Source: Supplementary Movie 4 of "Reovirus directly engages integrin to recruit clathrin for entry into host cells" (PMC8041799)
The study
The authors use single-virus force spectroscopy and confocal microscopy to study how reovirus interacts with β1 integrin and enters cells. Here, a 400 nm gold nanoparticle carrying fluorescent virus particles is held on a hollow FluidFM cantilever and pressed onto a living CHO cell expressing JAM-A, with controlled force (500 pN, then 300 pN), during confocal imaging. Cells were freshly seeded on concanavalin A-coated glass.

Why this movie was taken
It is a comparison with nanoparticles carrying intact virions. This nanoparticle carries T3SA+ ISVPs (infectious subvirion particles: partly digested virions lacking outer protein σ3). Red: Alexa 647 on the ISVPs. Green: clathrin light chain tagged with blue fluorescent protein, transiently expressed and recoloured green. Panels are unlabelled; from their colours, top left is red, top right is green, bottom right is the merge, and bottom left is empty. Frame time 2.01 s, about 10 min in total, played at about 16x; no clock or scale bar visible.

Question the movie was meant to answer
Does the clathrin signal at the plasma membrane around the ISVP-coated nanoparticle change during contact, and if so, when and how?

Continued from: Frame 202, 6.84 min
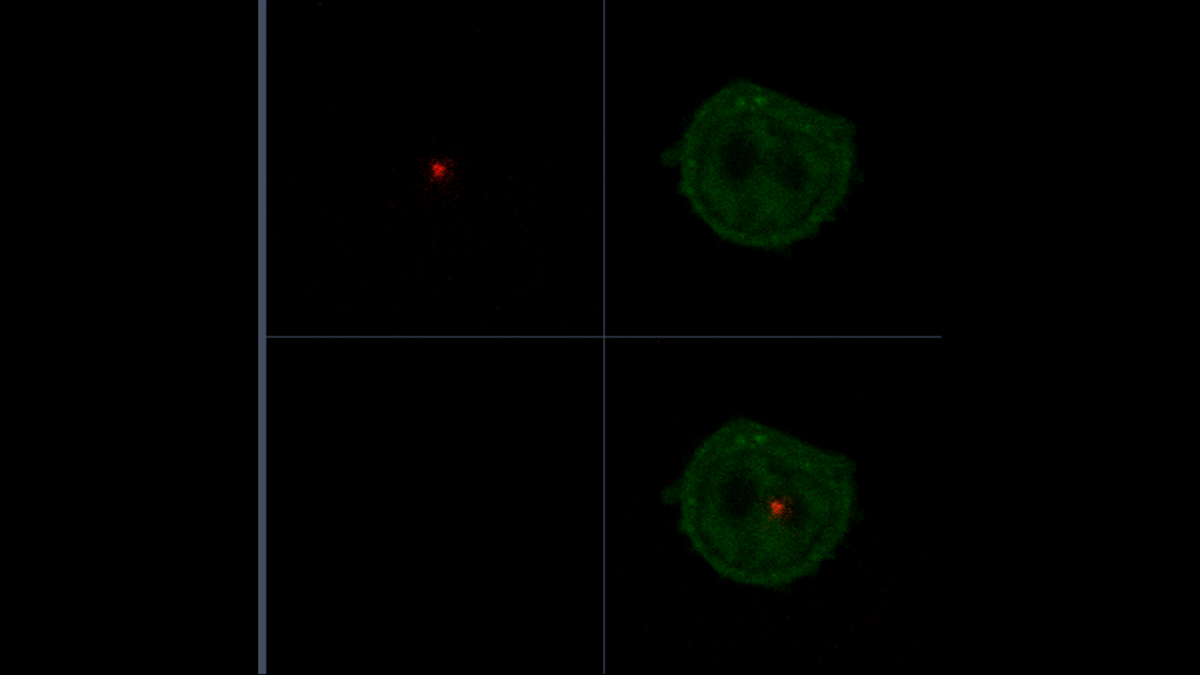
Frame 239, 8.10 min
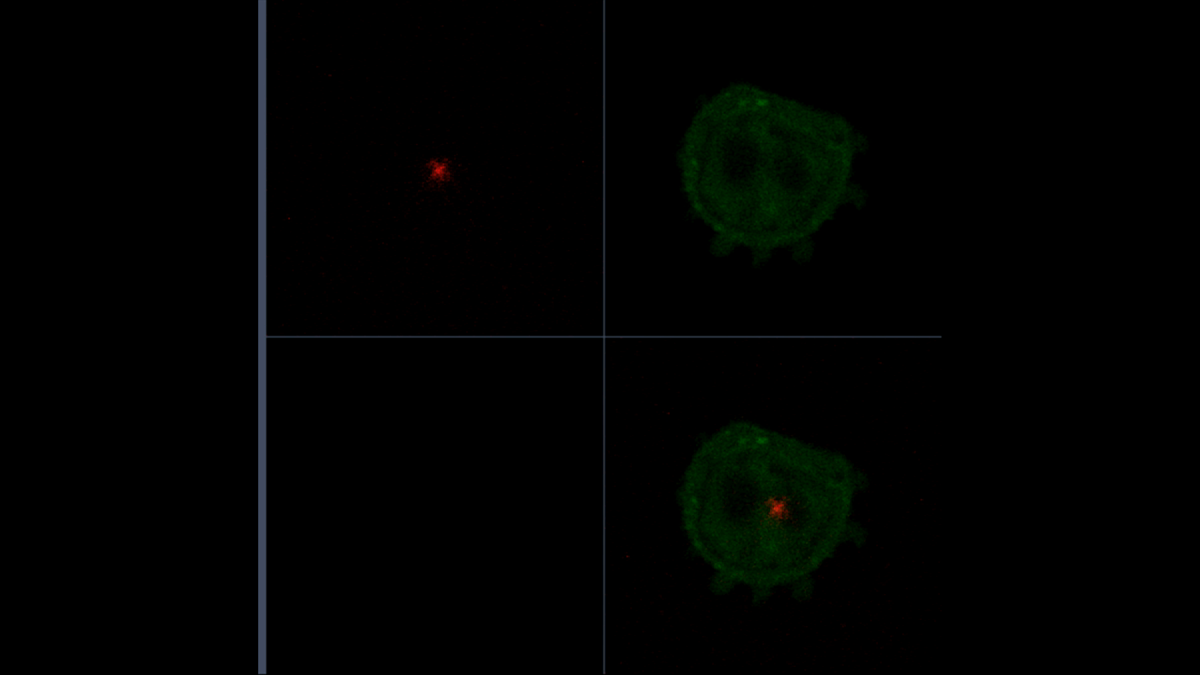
The cell shifts its blebbing to a new stretch of margin, while the ISVPs still gather no visible clathrin. The far-flank bleb shrinks and is gone by about 7.7 min. Meanwhile, blebs emerge below the shoulder, opposite the apex and, more faintly, at the shoulder itself by about 7.24 min. Two more flank the one opposite the apex by 7.69 and 7.89, leaving three side by side. Neighbouring sites failing in turn suggests locally weakened membrane-cortex attachment under shared pressure, although independent failures could look the same. The bleb below the shoulder is already smaller by 8.10 min.

The vacuole at the shoulder remains in place while the new bleb inflates beside it. It stays with the cell body instead of entering the bleb, as expected of an organelle held behind the cortex.

Light chain remains detectable in the puncta beneath the apex, but none builds up beside the ISVPs, whose spot now carries a wide, faint halo, probably from accumulated focus drift. The case against a sustained strong coat now spans eight minutes, though bleaching limits sensitivity to faint recruitment.

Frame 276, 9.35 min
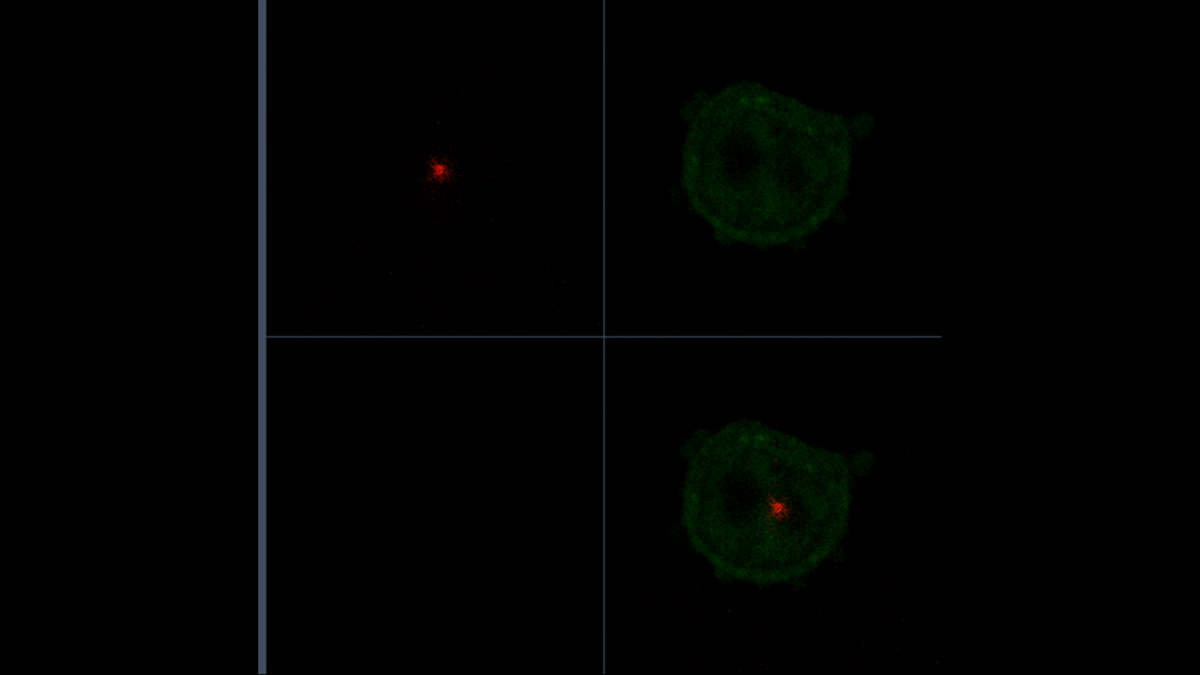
The cell pulls in its latest group of blebs while the ISVPs, more than nine minutes into imaging, still gather no visible clathrin. The three neighbouring blebs opposite the apex shrink together over about a minute to low stubs, as expected if actomyosin rebuilds along that whole stretch of cortex. The bleb below the shoulder shrinks to a nub and the shoulder bleb is gone by about 8.7 min. The shoulder then fails again: a bleb appears by 9.15 min and rounds up by 9.35, the fifth round of blebbing in that region, with onsets roughly two to two and a half minutes apart. One beside the apex, distinct by about 8.4 min, also enlarges.

The vacuole at the shoulder remains detectable through all of this, fainter only as the light chain around it dims.

The puncta beneath the apex dim with the rest of the light chain but stay put, at about twice the brightness of their surroundings, and nothing comparable forms at the ISVPs. ISVPs may be poor triggers of clathrin assembly; in other work they can penetrate the plasma membrane directly and bypass endocytosis (PMC8906592, PMC7065821). Imperfect contact and bleaching leave alternatives open.

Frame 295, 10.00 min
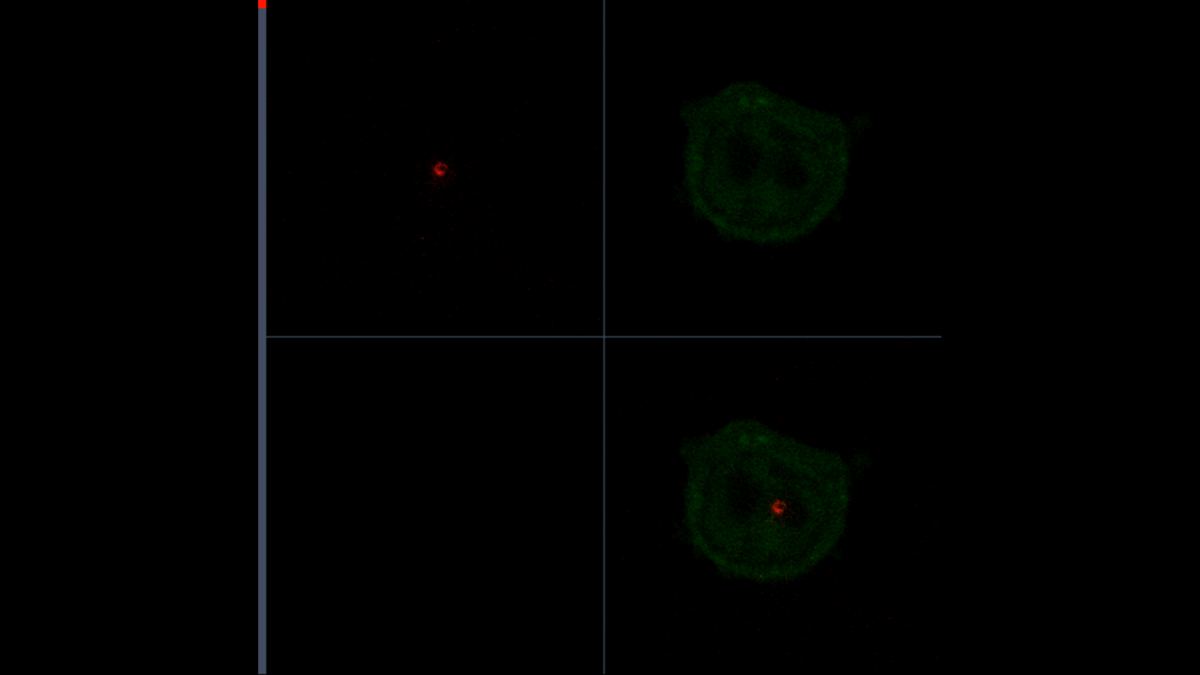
The view of the bead, rather than the clathrin machinery, shows the main change at the end. The ISVPs remain a wide, fuzzy spot until 9.93 min, then within one frame, about 2 s, lose their halo and return to the small broken ring of the opening seconds. In the same step, the nucleolus beneath them darkens and the cell outline shrinks by about 5%. Bead and cell interior changing together best fit a jump in focal plane, back to near where it lay early on, though a cantilever move could contribute. The ISVP signal drops by about 44%, but its peak stays as bright and in place, and a similar drop accompanied the plane shift at the start, so lost out-of-focus light is likelier than virus uptake or release.

The light chain does not recover with the focus; it stays near 10% of its starting level, so the long dimming was mostly bleaching. No matching light-chain ring or punctum forms, though the apical puncta remain about twice as bright as their surroundings. Over ten minutes, the movie thus gives no sign of sustained strong clathrin recruitment to the ISVPs; faint or brief recruitment and imperfect contact remain possible.

The shoulder bleb shrinks slowly from about 9.6 min while the bleb beside the apex persists, and both look smaller in the last step, probably because the plane moved. The stubs opposite the apex flatten, continuing the cortical cycling.

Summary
Reovirus entry begins when particles bind host receptors, which may then trigger clathrin assembly at the membrane. Here, ISVPs on a held bead were presented to a poorly spread, blebbing CHO cell. At the start, diffuse light chain filled cytoplasm and nucleus. As it faded to about 10% of its starting level, mostly by bleaching, puncta and patches became resolvable by 0.37 min; those beneath the cell's apex remained detectable to 10 min. No comparable structure appeared at the ISVPs.

The cell's most visible activity was cortical. Blebs often inflated within about 4–8 s, probably where pressure lifted membrane from cortex, and commonly retracted over tens of seconds, probably through actomyosin. Sites moved around the margin, with much resorption by 6.84 min and renewed blebbing by 8.10 min. The cell slid a few percent of its width beneath the bead during the first two minutes and back by about 3.3 min. The ISVP spot faded by nearly half within the first 4 s, recovered, then spread slowly into a halo; after 9.93 min it returned in one frame to its early broken-ring form as the nucleolus and outline changed. Slow focus drift and a final refocus explain this best.

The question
I saw no sustained increase in clathrin around the ISVPs at any point, so there is no onset to time. Light chain at the bead fell with the rest of the cell and never exceeded its immediate surroundings; the changes in their ratio followed the dark nucleolus moving in and out of the plane. The frames at 0.65, 3.06 and 6.84 min show puncta elsewhere but no spot or ring at the ISVPs; the 10.00 min frame agrees, with weaker signal. In the companion movie with intact virions, by contrast, a light-chain focus at the bead stands about 1.7 times above its surroundings by about 0.7 min and more than three times above them later, in a plane that also passes through the nucleus and despite bleaching. A comparable response here should therefore have been seen. With a dye-coated bead, as here, none appears. Brief or faint recruitment could still be missed because of the bright early pool and later bleaching, the contact itself is not visible, and each condition here is one cell.

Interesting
Light chain appears inside the nucleus, excluded from nucleoli. Overexpressed light chain may exceed available heavy chain and enter as free protein, making the reporter less sensitive to coats; the nucleus of the cell in the virion movie is darker. I am moderately sure, since out-of-focus cytoplasm could contribute. Z-stacks, heavy-chain staining and endogenous tagging would test this.

Some bleb sites fail again soon after retraction. The shoulder region inflates five times, with onsets near 0.4, 2.3, 4.7, 7.2 and 9.1 min, and the far flank again by 6.63 min. Cortex there may be repaired but weakly attached. The recurrence is clear, the cause uncertain. A vacuole just inside the shoulder outlasts every cycle; whether it weakens the cortex there is a guess. Imaging actin, myosin and ezrin, inhibiting myosin, and comparing unpressed cells and bare beads would separate spreading, force and virus effects.

The puncta beneath the apex stay nearly in place for minutes, longer than typical coated pits last. They may be endosomal or Golgi-associated clathrin, or stable surface plaques. Persistence is clear; identity is a guess. AP-1, AP-2 and endosome markers would distinguish these, and photobleaching recovery would show whether their clathrin exchanges.

